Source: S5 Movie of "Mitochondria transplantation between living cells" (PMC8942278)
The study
The authors use FluidFM, an atomic force microscope whose hollow cantilever is also a tiny pipette, to enter single living cultured cells and apply suction or inject fluid at a chosen spot, while watching organelles under the microscope.

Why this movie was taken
It is part of the basic description of using the probe on mitochondria. The cells are human U2OS osteosarcoma cells expressing su9-BFP, a blue fluorescent protein targeted to the mitochondrial matrix, shown here in white. No drug treatment is mentioned. The magenta arrowhead marks the site where the probe acts; the probe itself is not labelled. Left: cell-wide view, scale bar 10 µm. Right: enlarged view of the probe site, scale bar 5 µm. Spinning disk confocal imaging at 37 °C. The printed clock runs from 00:00:00 to 01:28:27 min, most likely minutes:seconds:hundredths, so about 88 s over 279 frames. The moment suction starts and the pressure used are not stated for this movie.

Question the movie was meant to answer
What, if anything, happens to the mitochondria near the probe and elsewhere in the cell during the manipulation, when, and how far from the probe?

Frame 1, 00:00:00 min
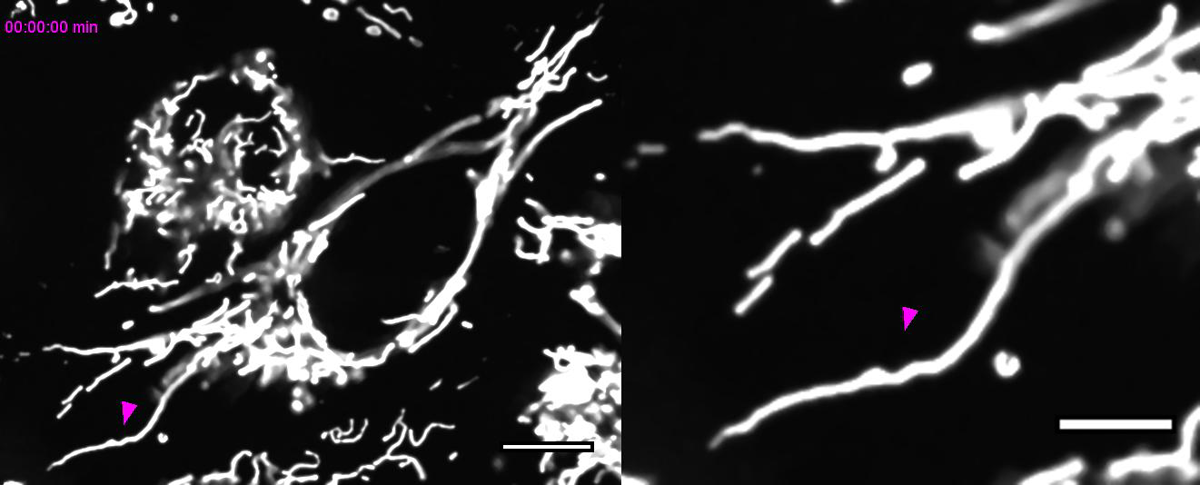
The target is a living U2OS cell whose mitochondria are still intact, with no sign of a response to the probe. Su9-BFP fills the matrix, so it outlines each mitochondrion's inner compartment; it does not show the outer membrane or microtubules, or directly report membrane potential. Mitochondria crowd around the dark, oval nucleus and send long tubules into the thin periphery, while neighbouring cells hold their own networks.

In mammalian cells, such tubules are usually held along microtubules by motors and tethered to the ER, and fusion and Drp1-driven fission keep remodelling them. Their extended, nearly parallel course here fits that arrangement, though the tracks are unseen. At the probe site, one smooth tubule runs roughly 20 µm from the perinuclear mass to a free tip, with its matrix signal unbroken and no regular beading. Shorter rods and a small, curled mitochondrion lie nearby, so separate pieces exist at the outset and cannot later be credited to the probe.

The arrowhead sits within about 2 µm of the tubule's flank. Suction there would test whether a local pull drags, stretches or divides the mitochondrion, and whether the disturbance spreads. Whether the probe is already inside the cell cannot be told from this frame.

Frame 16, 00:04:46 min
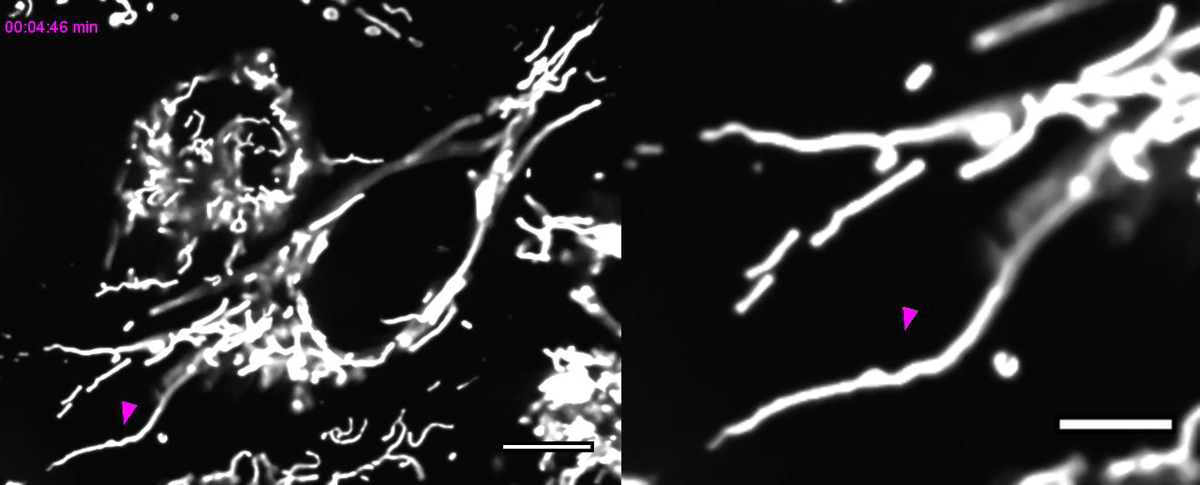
The target mitochondrion has not yet responded to the probe. Its su9-BFP signal weakens over these few seconds along a stretch on its nucleus-facing side, roughly 5-12 µm from the arrowhead, leaving one bright bead about 10 µm away. Lost or redistributed matrix could look like this and would be an early step toward beading. But the weak stretch looks blurred rather than narrow, and the perinuclear network, an unconnected tubule alongside and the rounded neighbouring cell all dim with it, while the tip and small rods in the thin periphery do not. Mitochondria in the thicker parts of both cells are therefore probably leaving the focal plane together. Whether the approaching probe or simple drift causes this cannot be told.

The bead was already a slight swelling at the start, so it mainly stands out because the tubule on either side of it is softer. A connection persists through it, so division is not shown. The part beside the probe and the distal tip stay smooth, bright and in place, so the mitochondrion is not visibly being dragged. Small rods and a short perinuclear mitochondrion only pivot, and the wider network is otherwise little changed.

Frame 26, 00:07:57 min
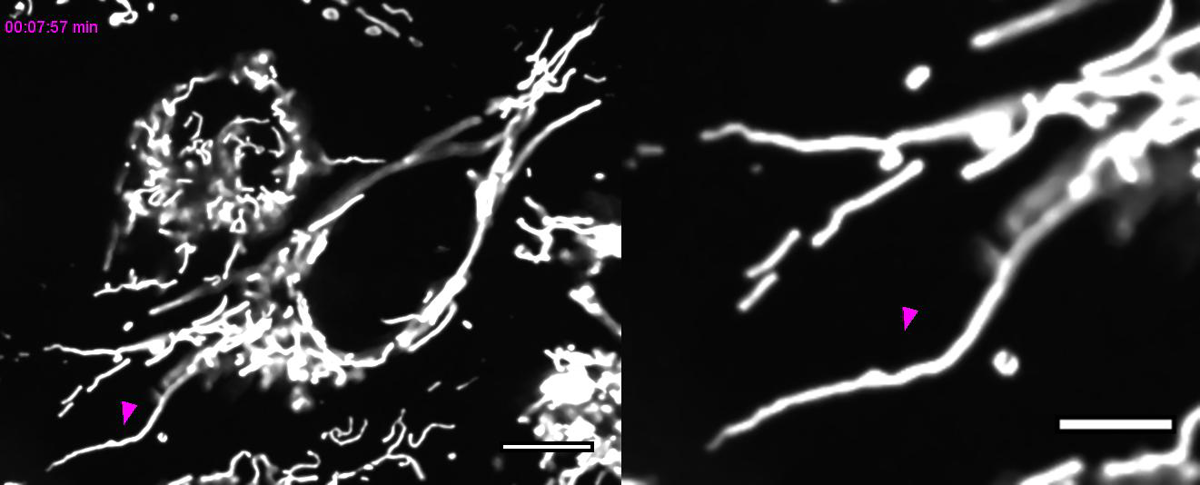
The target mitochondrion is still one continuous tubule, and it has not yet responded to the probe. The su9-BFP signal on its nucleus-facing side faded further for about a second, then returned within roughly another second as a sharp, unbroken line running through the bead into the perinuclear network, before softening slightly again. Matrix protein lost or redistributed would be unlikely to reappear so fast in the same place, so neither thinning nor early beading explains the weak stretch.

The focal plane most likely moved relative to the cell. Mitochondria in the thicker part near the nucleus, and others well away from the probe, sharpened together, while the small rods in the thin periphery dimmed slightly. Whether the approaching probe or simple focus drift caused this is unclear. The bead persists as a pre-existing swelling, and the tubule's flank beside the probe keeps its course, so no pull, stretch or division is evident.

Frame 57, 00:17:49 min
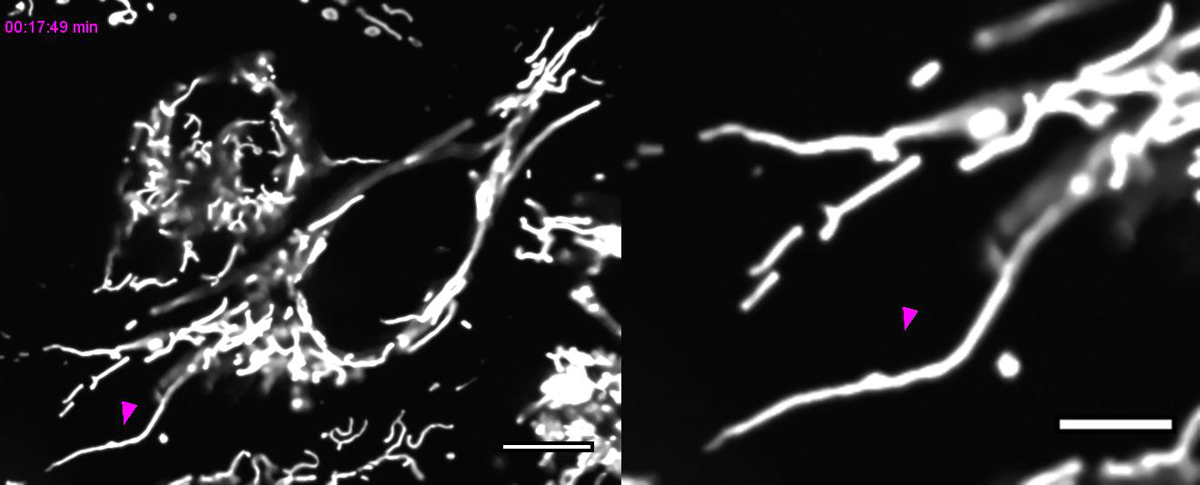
The target mitochondrion still shows no mechanical response: beside the probe, it keeps its course, free tip and slight kink through these ten seconds. An effective pull would be expected to bend or stretch the tubule toward the probe, so suction has probably not begun, or is too weak or too poorly coupled to grip it. Its nucleus-facing part stays faint but continuous through the persistent bead, further supporting a stable swelling in a tubule lying partly out of focus.

The clearest change is in a separate rod about 5 µm from the probe. Its outer end curls into a hook, approaches the neighbouring short rod, then takes on a small forked shape. A gap remains, so the two have not visibly fused. Motors or ER contacts commonly move mitochondrial ends this way, and could be doing so here. With the probe-facing flank still, this looks like ordinary remodelling rather than a disturbance spreading from the probe. The wider network keeps its overall layout.

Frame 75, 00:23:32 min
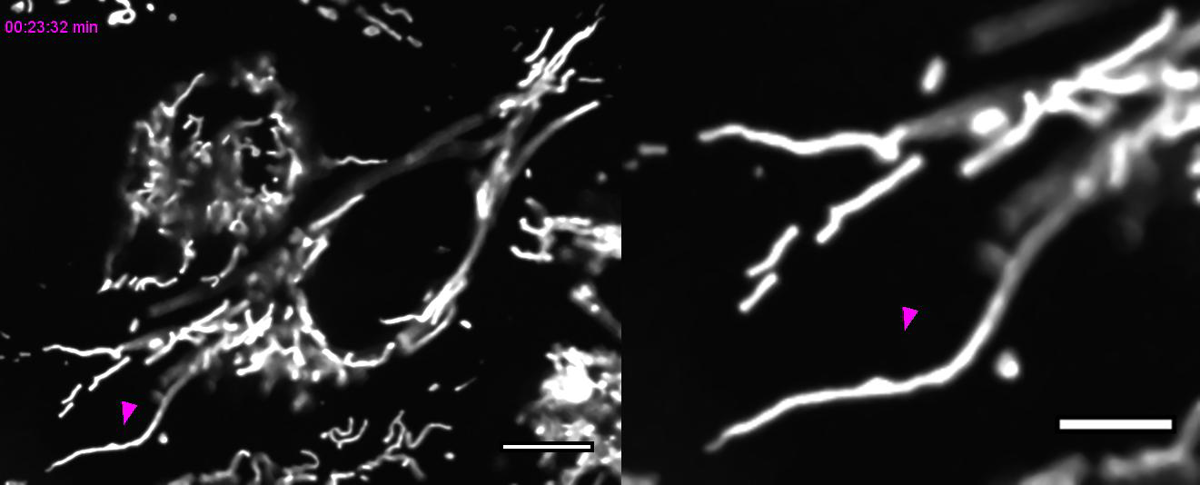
The target mitochondrion is not drawn to the probe; its flank first moves the other way. Within about two to three seconds the few micrometres of tubule facing the arrowhead sidestep roughly 0.4 µm away from it, then stay there, while the stretch nearer the free tip and neighbouring rods hardly shift. A small push by the probe or its fluid could do this, but so could ordinary motor-driven flexing. Its kink and continuous matrix signal persist, so there is no evidence of effective suction. For about five seconds the nucleus-facing part and its bead hardly change in brightness. Within the last second both fade abruptly, as do the perinuclear network and the rounded neighbouring cell, while the tip and small rods in the thin periphery stay bright and sharp. That pattern fits a focal shift toward the dish, not matrix loss. Because an untouched neighbour takes part, deformation of the target cell alone cannot explain it; probe contact moving the dish, or ordinary focus drift, remains possible.

Unforced remodelling continues nearby. The rod that had formed a small fork is again simple-ended, so the fork was transient and did not mature into a lasting branch. A short, separate mitochondrion farther off gradually pivots upright, probably through motors or ER contacts. Neither moves toward the probe.

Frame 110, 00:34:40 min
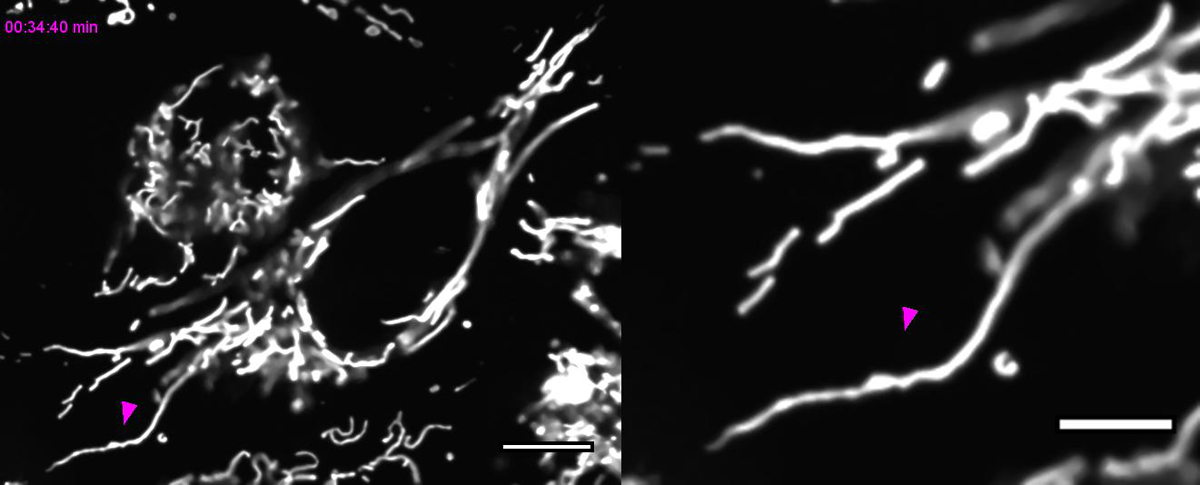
The target mitochondrion remains one continuous tubule, with no peak or drawn-out point toward the probe. Its nucleus-facing part regains much of its su9-BFP signal within about four seconds, together with the perinuclear network and the rounded neighbour, while the bead stays in place. This recovery supports a focal shift over matrix loss. The flank keeps its displaced position, about 2.7 µm from the arrowhead, until the last second, then slides back roughly 0.3 µm toward it as the tubule becomes slightly wavier around its small swelling near the probe. This undoes only part of its earlier sidestep, so ordinary flexing is as likely as an early pull, and it is worth following.

Small-scale remodelling continues. The compact mitochondrion just beyond the tubule's bend resolves into an open C-shape, consistent with the curled form present at the start, so it is probably tilting or coming into focus rather than newly swelling into a ring. A short stub against the tubule's flank swings more upright, and a side projection on a mitochondrion farther off bends into a hook. Motors or ER contacts could move such ends. Neither fission nor fusion is evident.

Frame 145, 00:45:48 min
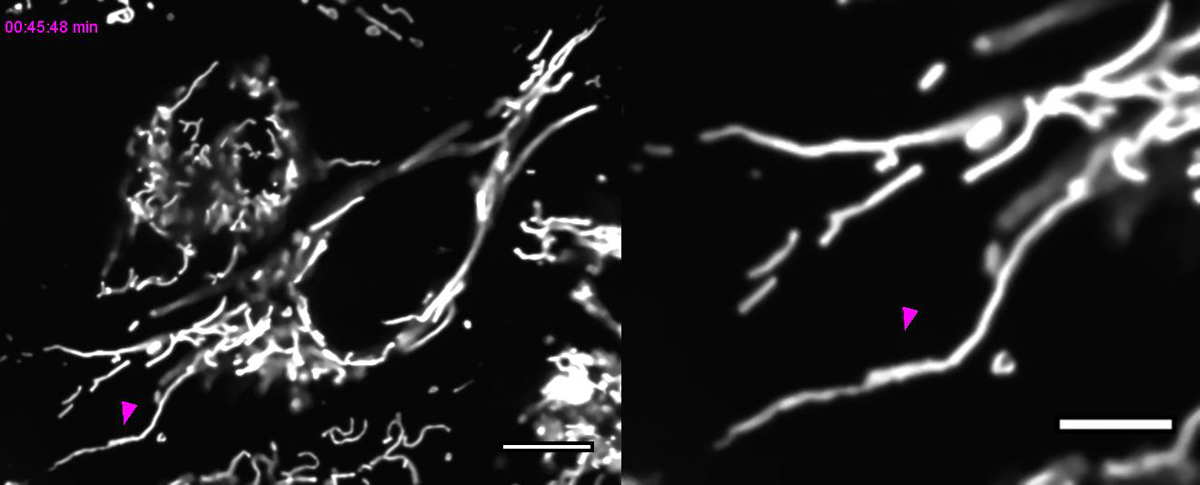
The target mitochondrion is still one continuous tubule, but the part beside the probe is changing shape and position. Within about four seconds, the former slight swelling becomes a short, thicker, straighter segment with a step at its tip-facing end, and by the end the bend on its nucleus side is sharper. This persists, so it is more than passing flexing. The segment also creeps about 0.5 µm nearer the arrowhead over the whole interval, while the stretch toward the free tip stays put. Because this only brings it back to where it lay at the start, about 2 µm away, and draws out no point, an early weak pull is possible but local rearrangement along microtubules or ER contacts explains it equally well. Matrix pooling or a small overlap could cause the thickness.

The nucleus-facing part becomes crisper as the distal tip and peripheral rods soften, which again fits a small focal shift. Its bead persists, with no matrix gap or sign of fission. Farther from the probe, a perinuclear branch end curls into a hook within about two seconds and keeps it, while the wider network holds its layout. No disturbance is spreading from the probe.

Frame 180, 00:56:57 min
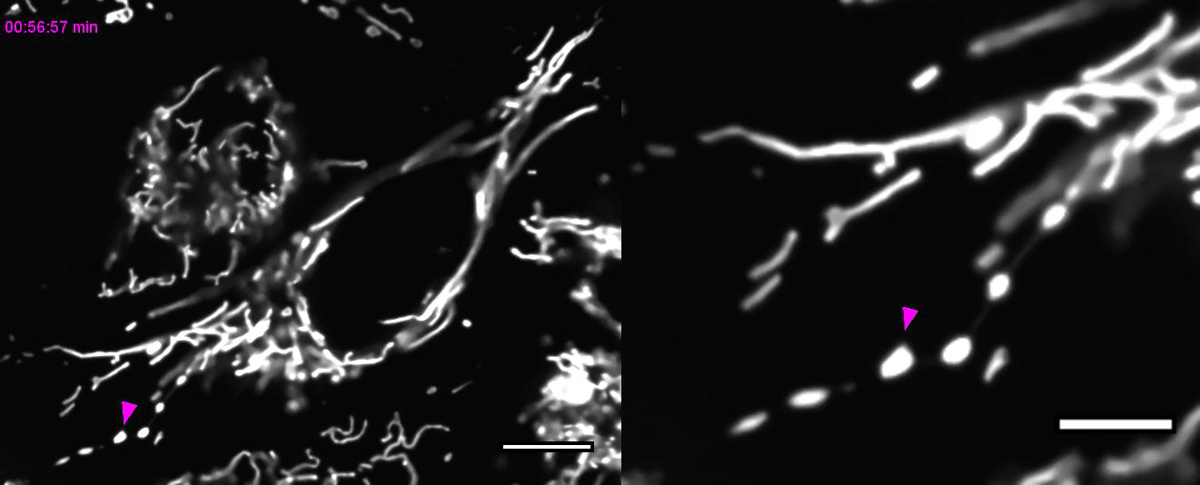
The target mitochondrion pearls, its first clear response near the probe. Over about three seconds its flank bows into a peak toward the arrowhead, closing from 1.9 to 1.3 µm, nearer than it has been before. Then, at about 49 s, the tubule becomes a string of beads in roughly one second. The nucleus-facing side constricts first, the tip side about a third of a second later, and beads reach about 8 µm from the probe in both directions. They then round up and mostly hold their places, except that the bead at the probe begins to edge toward it. This supports the earlier possibility of a weak pull, though suction itself is unseen.

Raised membrane tension probably makes the tubule unstable, squeezing matrix into beads. Faint su9-BFP threads still join the nucleus-facing beads; elsewhere they are barely visible or absent, so fission is not established. Separate rods 5-6 µm from the probe stay unbeaded, suggesting that the disturbance travels along the mitochondrion rather than spreading evenly through the cytosol. Calcium entry can also cause pearling within seconds [PMC13627768], but when the plasma membrane was breached in a companion movie from this study, matrix calcium rose across the cell and the whole network rounded up. The network here stays tubular, so such a flood is unlikely; a purely local calcium or osmotic change remains possible.

The nearby C-shaped mitochondrion elongates without beading as pearling begins, perhaps because the cytoplasm is also disturbed.

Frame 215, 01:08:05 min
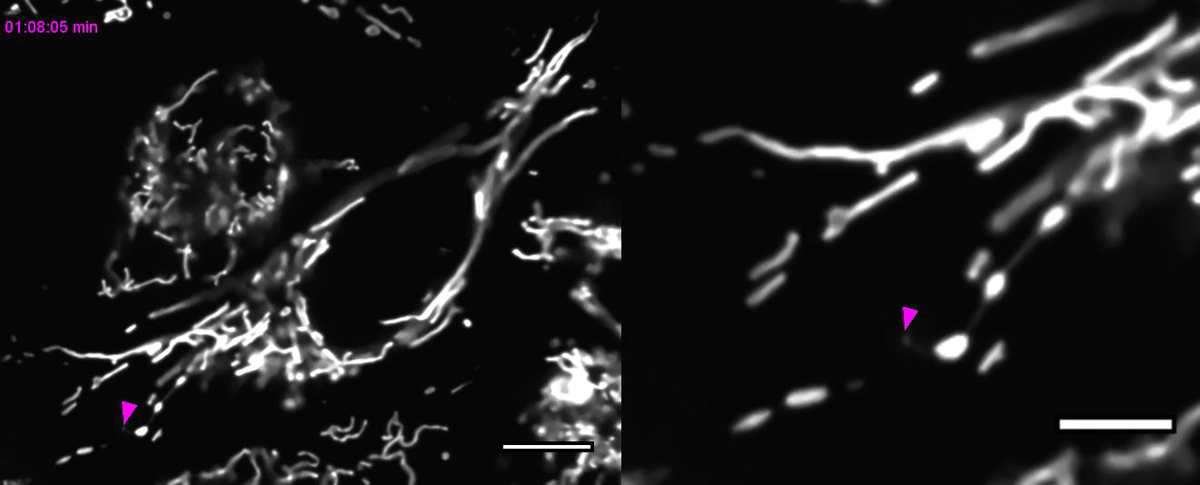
The probe now appears to take up part of the pearled mitochondrion. Over roughly eight seconds, the bead at the arrowhead, first drawn into a point toward it, shrinks to a speck and then almost vanishes, its last su9-BFP signal beside the probe site. This is the strongest evidence so far for suction. Bleaching or a focus shift should not spare the sharp, bright beads either side. Matrix leaking from a ruptured bead remains possible, and passage into the unlabelled probe is inferred.

The next bead toward the nucleus lengthens toward the probe and shifts only a few tenths of a micrometre, while faint threads still link it to the beads behind. Pull is therefore probably passing along the remaining tubule. The tip-side beads, about 5 µm away, barely move, suggesting their connection is broken or carries little force, though matrix signal alone cannot prove fission. Unconnected rods and the wider network remain tubular, so the loss is confined to this mitochondrion.

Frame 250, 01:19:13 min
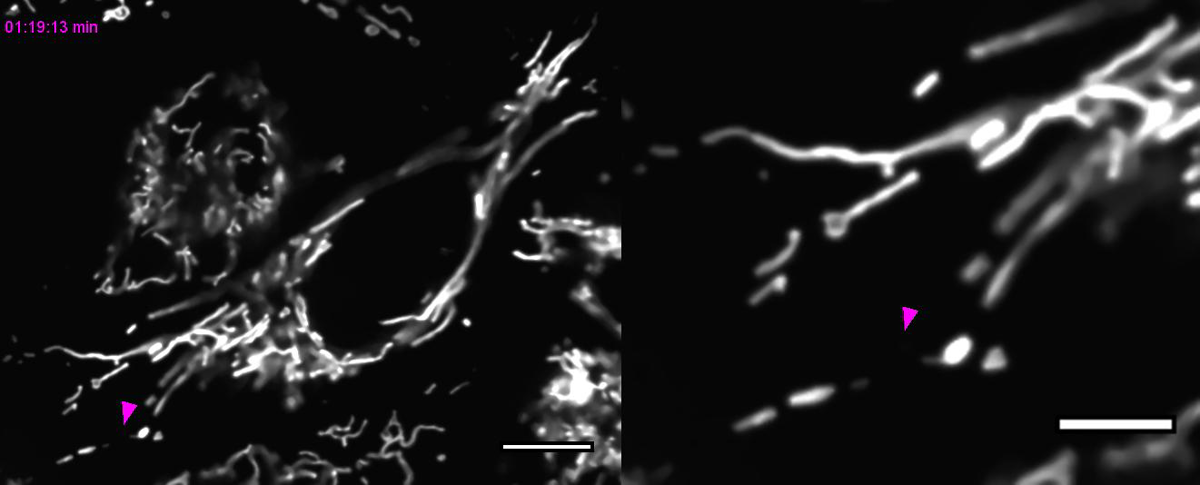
The pearled mitochondrion appears to part on both sides of its surviving middle bead, and the section still joined to the network relaxes back into a tubule. First, within about two seconds, the su9-BFP thread between the bead nearest the probe and the next bead breaks, roughly 3 µm from the arrowhead. Its stump shortens and thickens, then over about eight seconds the two beads behind it spread into spindles and merge into a nearly even, tapering tubule. Slight defocus softens this region but cannot explain that reshaping.

Losing the thread probably released the pull, so membrane tension fell and matrix flowed back along the tubule. That order favours tension over a lasting calcium or osmotic change as the cause of pearling. The new end keeps its matrix, suggesting the inner membrane has resealed. Whether the thread simply snapped or Drp1 helped cut it is unknown, and an outer-membrane tether without matrix could remain, since pulled mitochondria elsewhere can draw out such tubules [PMC10998583].

The bead nearest the probe then loses its own faint strand to the probe site. The strand fades over the next few seconds, and at about 74 s the last diffuse signal at the arrowhead vanishes within a third of a second, perhaps as the probe lifts or its hold fails. A short tail remains on the bead, ending about 1.6 µm from the arrowhead and lying along the tubule's former course toward the tip-side fragments. The bead stays compact and no further uptake occurs. The tip-side fragments remain, and the wider network stays tubular.

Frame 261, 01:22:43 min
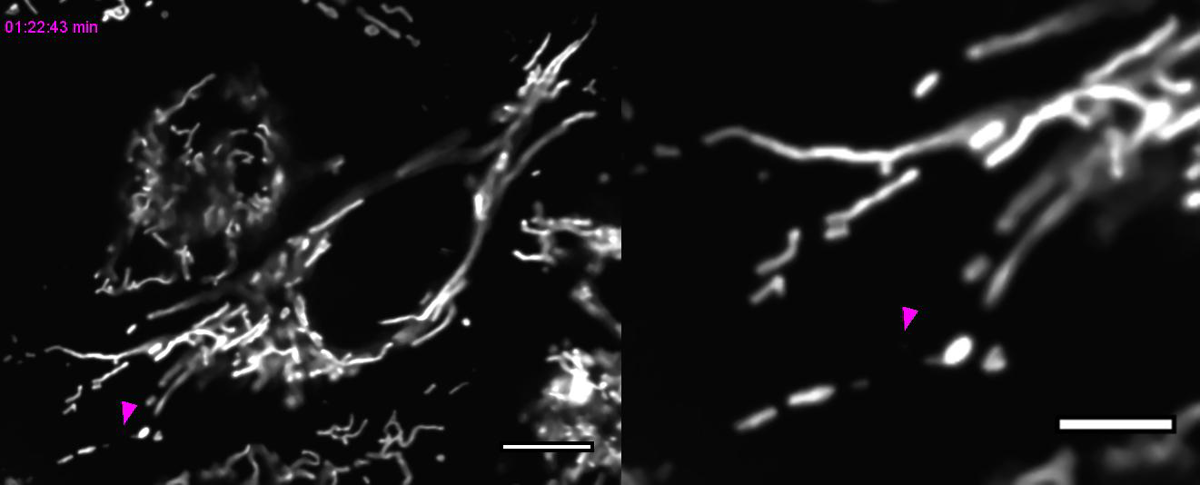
The divided mitochondrion has settled into a stable state, with no further uptake, division or rejoining over these 3.5 seconds. The part still joined to the network keeps its smooth, tapering shape and does not bead again, which supports the view that the pull on it ended when the thread parted. Its new end hardly retracts, leaving a gap of about 1.7 µm to the bead nearest the probe, so tethers to microtubules or ER probably hold it in place.

That bead and the two larger tip-side fragments keep their compact shapes and su9-BFP signal. Steady matrix retention suggests their inner membranes are sealed, though it does not show that they still hold a membrane potential. The bead's faint tail still points past the probe site toward the tip-side fragments, and the bead does not advance, so nothing shows that the probe still pulls on it.

Nearby rods remain tubular: one rod's rounded end opens into a small, squared hook while faint, shallow swellings begin to show along its shaft. The wider network remains tubular, so the lasting damage is still confined to the target mitochondrion.

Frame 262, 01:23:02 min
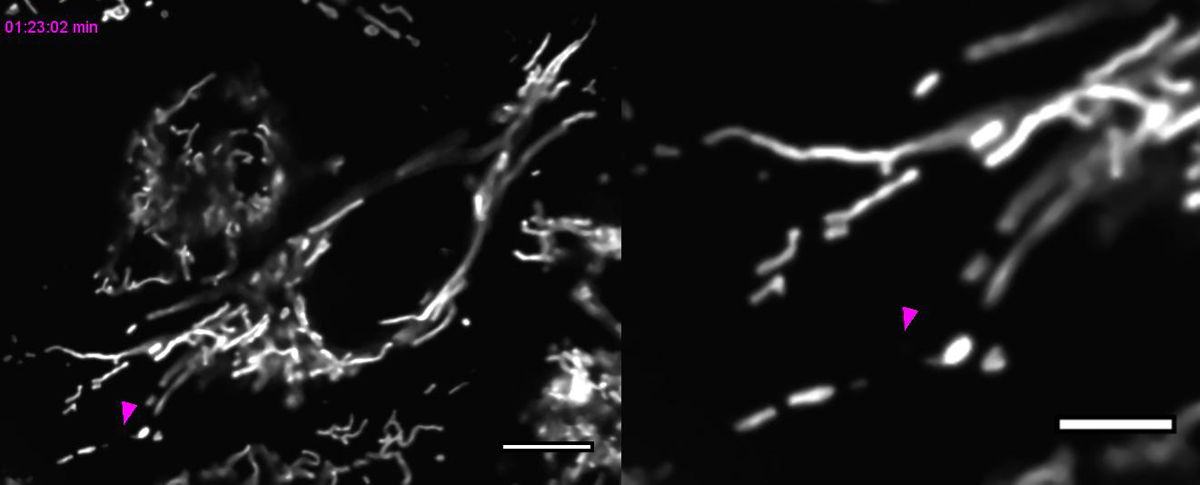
The divided mitochondrion does not visibly change over this roughly 0.3 s. The part still joined to the network remains a smooth, tapering tubule, with its new end in the same place, so it is neither retracting nor beading again. The bead beside the probe also keeps its compact shape and faint tail without advancing, and the tip-side fragments hold their position and su9-BFP signal.

The network-joined tubule dims slightly, together with the short rod beside its end and the separate tubule running alongside it, while all keep their outlines. Because unconnected mitochondria dim together, a slight focal shift is more likely than matrix leaking from the cut end. The stillness adds little beyond the previous note, but it fits a mitochondrion no longer under changing pull, with sealed ends and probably held by its microtubule or ER attachments.

